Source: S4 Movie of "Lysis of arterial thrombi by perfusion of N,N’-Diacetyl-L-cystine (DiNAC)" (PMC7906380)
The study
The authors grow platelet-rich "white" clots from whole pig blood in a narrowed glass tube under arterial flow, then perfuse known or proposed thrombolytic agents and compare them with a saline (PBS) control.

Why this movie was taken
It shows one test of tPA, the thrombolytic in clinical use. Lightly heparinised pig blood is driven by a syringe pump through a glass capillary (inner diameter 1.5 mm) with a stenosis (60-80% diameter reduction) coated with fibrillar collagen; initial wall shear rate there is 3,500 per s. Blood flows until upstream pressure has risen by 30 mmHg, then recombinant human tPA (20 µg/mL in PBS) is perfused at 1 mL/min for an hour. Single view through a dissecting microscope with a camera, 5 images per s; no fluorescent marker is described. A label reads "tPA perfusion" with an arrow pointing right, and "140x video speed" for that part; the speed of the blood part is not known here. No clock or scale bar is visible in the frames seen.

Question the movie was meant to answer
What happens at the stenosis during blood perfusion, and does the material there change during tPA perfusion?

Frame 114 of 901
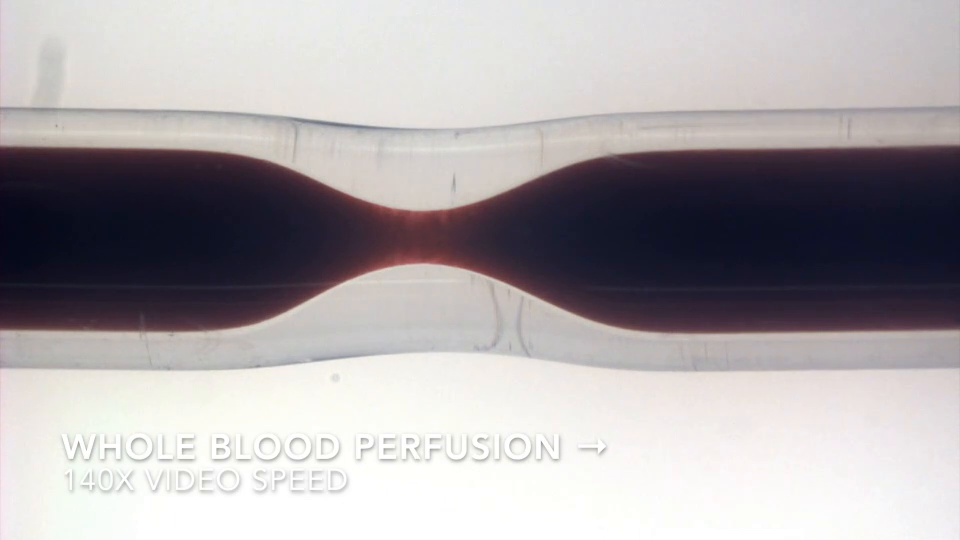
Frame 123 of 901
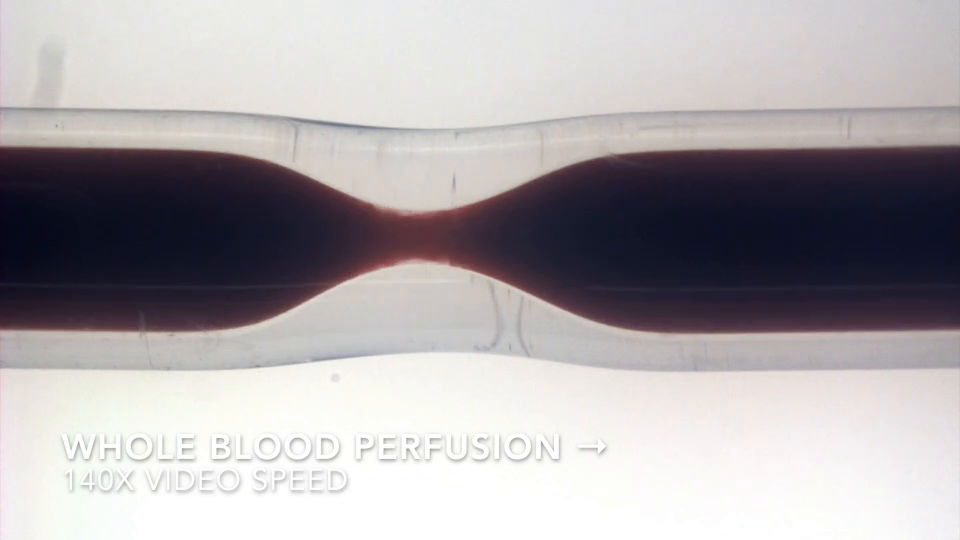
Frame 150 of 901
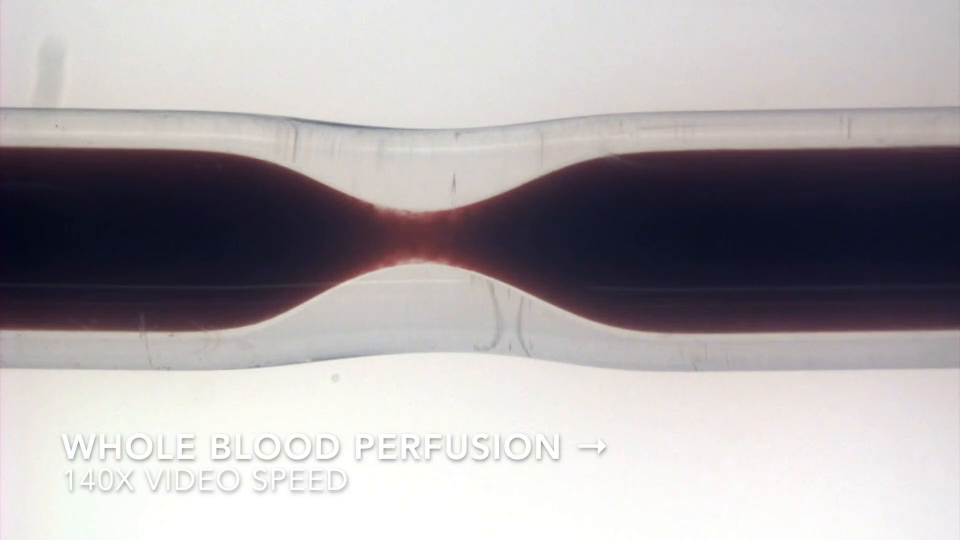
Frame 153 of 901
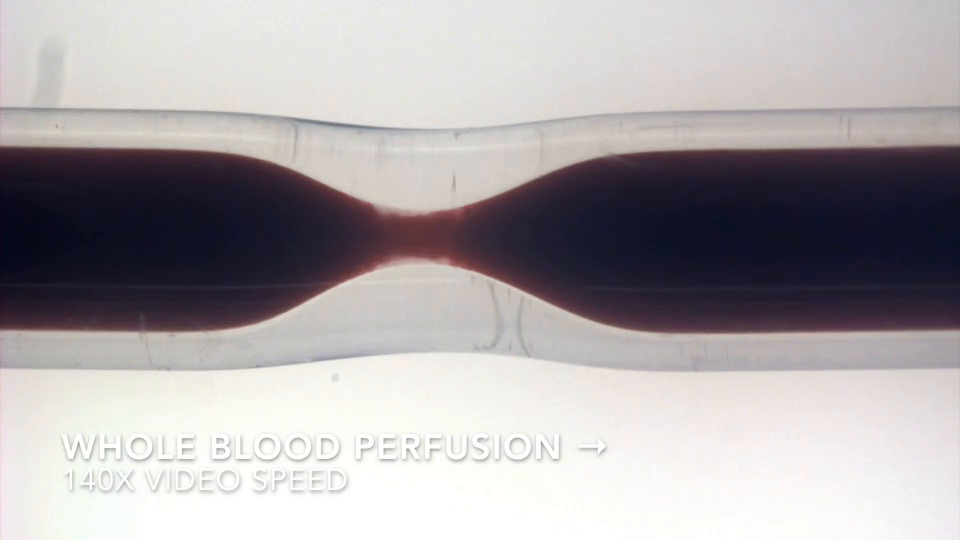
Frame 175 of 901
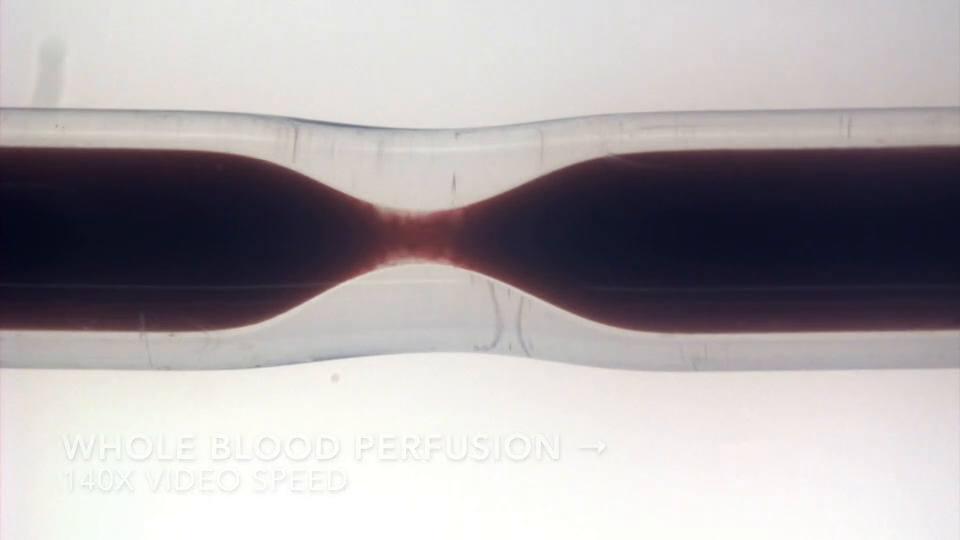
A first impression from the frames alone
Thrombus wall layer thickens in steps as red-cell-free plugs pass, with slower inward growth between. Seen: the blood edge in the throat is smooth and against the glass at frame 114 and irregular and stepped inward at frame 123. It stays nearly put through frame 148, then is narrower and rougher at frames 153-159. The notes place a grey plug at each step and measure narrowing from about 0.44 to 0.41 mm and then 0.41 to 0.38 mm. Established: platelets normally add to a high-shear thrombus from the flowing blood. Inference: part of the growth may be bulk addition, by a platelet mass that jams and shears through, leaving a shell on the wall. Alternatively, a bubble's moving air-liquid front may press soft aggregates to the glass and activate platelets or unfold von Willebrand factor. The summary reports that a clear segment in the PBS run left no such step, so the step does not follow from every clear segment.

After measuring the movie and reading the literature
Clot edge jumps when clear plugs stall
In a narrowed glass tube carrying pig blood, the visible edge of the clot lining jumped inward within seconds at three of the four moments when a clear plug, probably an air bubble, crossed an existing lining, though whether clot was added or only squeezed and cleared is untested.

What cannot be settled comes first. There is no pressure trace, platelet label or deliberate bubble here, only every second frame was decoded, and no calls remain. Cause and mechanism are therefore untested.

What is seen: across three runs with plugs during blood flow, the visible clot edge jumped inward at three of four plugs that crossed existing deposit, and at none of one on bare wall. In the main movie the plugs are at frames 25, 119-121 and 151. The summed edge shift was 0.47 px at frame 117 and 3.0 px at 123, then 2.7 px at 149 and 4.6 px at 153. Plug-free changes in this run never exceeded 0.18 px. The first reader's 'slower inward growth between' is wrong: the edge stayed or slipped slightly back. The ADAMTS13 run repeats the step (+7.7 px). The PBS plug is a counter-example (+0.09 px), and NAC shows a 0.6 px jump with no plug in the kept frames.

In the main movie the steps overlap the stretch where the plug rested. The match is imperfect: the first plug reached upstream of its step, and the second step runs 15 px past the sampled plug end. This favours the plug as cause without proving it.

Was clot added? Light through the throat rose smoothly from about frame 60, so deposit was building while the side edge hardly moved. Calibrated on the clean taper, it had displaced the equivalent of 6-7 px of blood before the first plug. The plugs changed that by 0.7-1.2 and -0.1 to 0.6 px, less than the edge steps. I therefore slightly prefer clearing and flattening of existing material. Several measurements weaken this. The bare-wall plug alone changed the light by 0.45-1.0 px. PBS showed the reverse pattern, a face-on rise without an edge step. Surface texture did not fall in the main or ADAMTS13 run. New deposition, or contraction during a flow pause, remains possible.

The plugs are most likely air, judged from sharp, gently curved ends, a later dark meniscus and round bubbles elsewhere. This is inferred.

The source paper measures from occlusion onward. In the text read, Figs 1 and 4 and the attachments, I found no mention of plugs or steps. The nearest paper opened, PMC7596481, treats growth and shrinkage of similar thrombi without such an event in the passages returned. Limited searches found nothing closer. The practical value is a caution: plugs in the line can coincide with abrupt changes in apparent clot thickness.

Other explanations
1. Bubble adds new platelets (front sweeps aggregates to the glass, or activates platelets/VWF), about 0.28. For: step only over deposit, overlaps the plug, persists; small face-on rise at the first plug. Against: face-on signal changes less than the edge; edge then stops or recedes; PBS plug gives no edge step. Not excluded.
2. Jammed platelet mass shears through and leaves a shell, about 0.10. For: grey mottled look at 119-151, held at least about 9 s. Against: a similar sharp-ended plug on bare wall (frame 25) leaves nothing; one event only.
3. Flow pause (syringe handling or stalled plug) lets deposit contract or grow, the plug being a marker, about 0.15. For: dwell time; NAC jump without a seen plug; PBS plug without a step. Against: step overlaps plug span. Needs the pressure trace; cannot be run.
4. Drift, focus, caption fade or splice, about 0.02. Caption-dark frame 115 precedes the first step, but 113 and 117 agree.

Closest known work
Nearest paper opened: PMC7596481 (keyword passages only). Same laboratory; lag, rapid accumulation, occlusion, shrinkage and platelet contraction in high-shear stenoses. Left as new: an abrupt edge step coinciding with a clear plug, absent from the passages returned. PMC7906380 (source, opened): same movie, not mentioned in the parts read. Abstracts seen only, not opened: PMC5460265 (air bubbles disrupt biofilms, revealing hidden heterogeneity: same physical idea, other deposit); PMC8964959 (air emboli in pigs; states bubbles activate platelets and coagulation in human blood in vitro); PMC7230880 (bubbles alter local haematocrit); PMC6863762 (review of occlusive thrombosis).

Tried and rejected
Stage drift or focus: tube edges stable apart from small shifts near frames 19-21. Caption fade at 115: excluded by 113/117 agreement. Coarse sampling of gradual growth: main-run plug-free changes are more than ten times smaller. Texture loss as a compaction test: failed in the main run and ADAMTS13. In-plug texture at frame 25: unusable, plug ends lay inside the box. Universal plug effect: rejected by PBS 77 and main 25. Throat jumps in abciximab frames 9 and 99 and NAC 175: caption fade, image shift or brightness change, not plugs. The NAC 109-113 jump was not inspected by eye: calls ran out. ADAMTS13 edge fluctuates at 93-105 while its caption fades, so its later 'roughening' is not relied on.

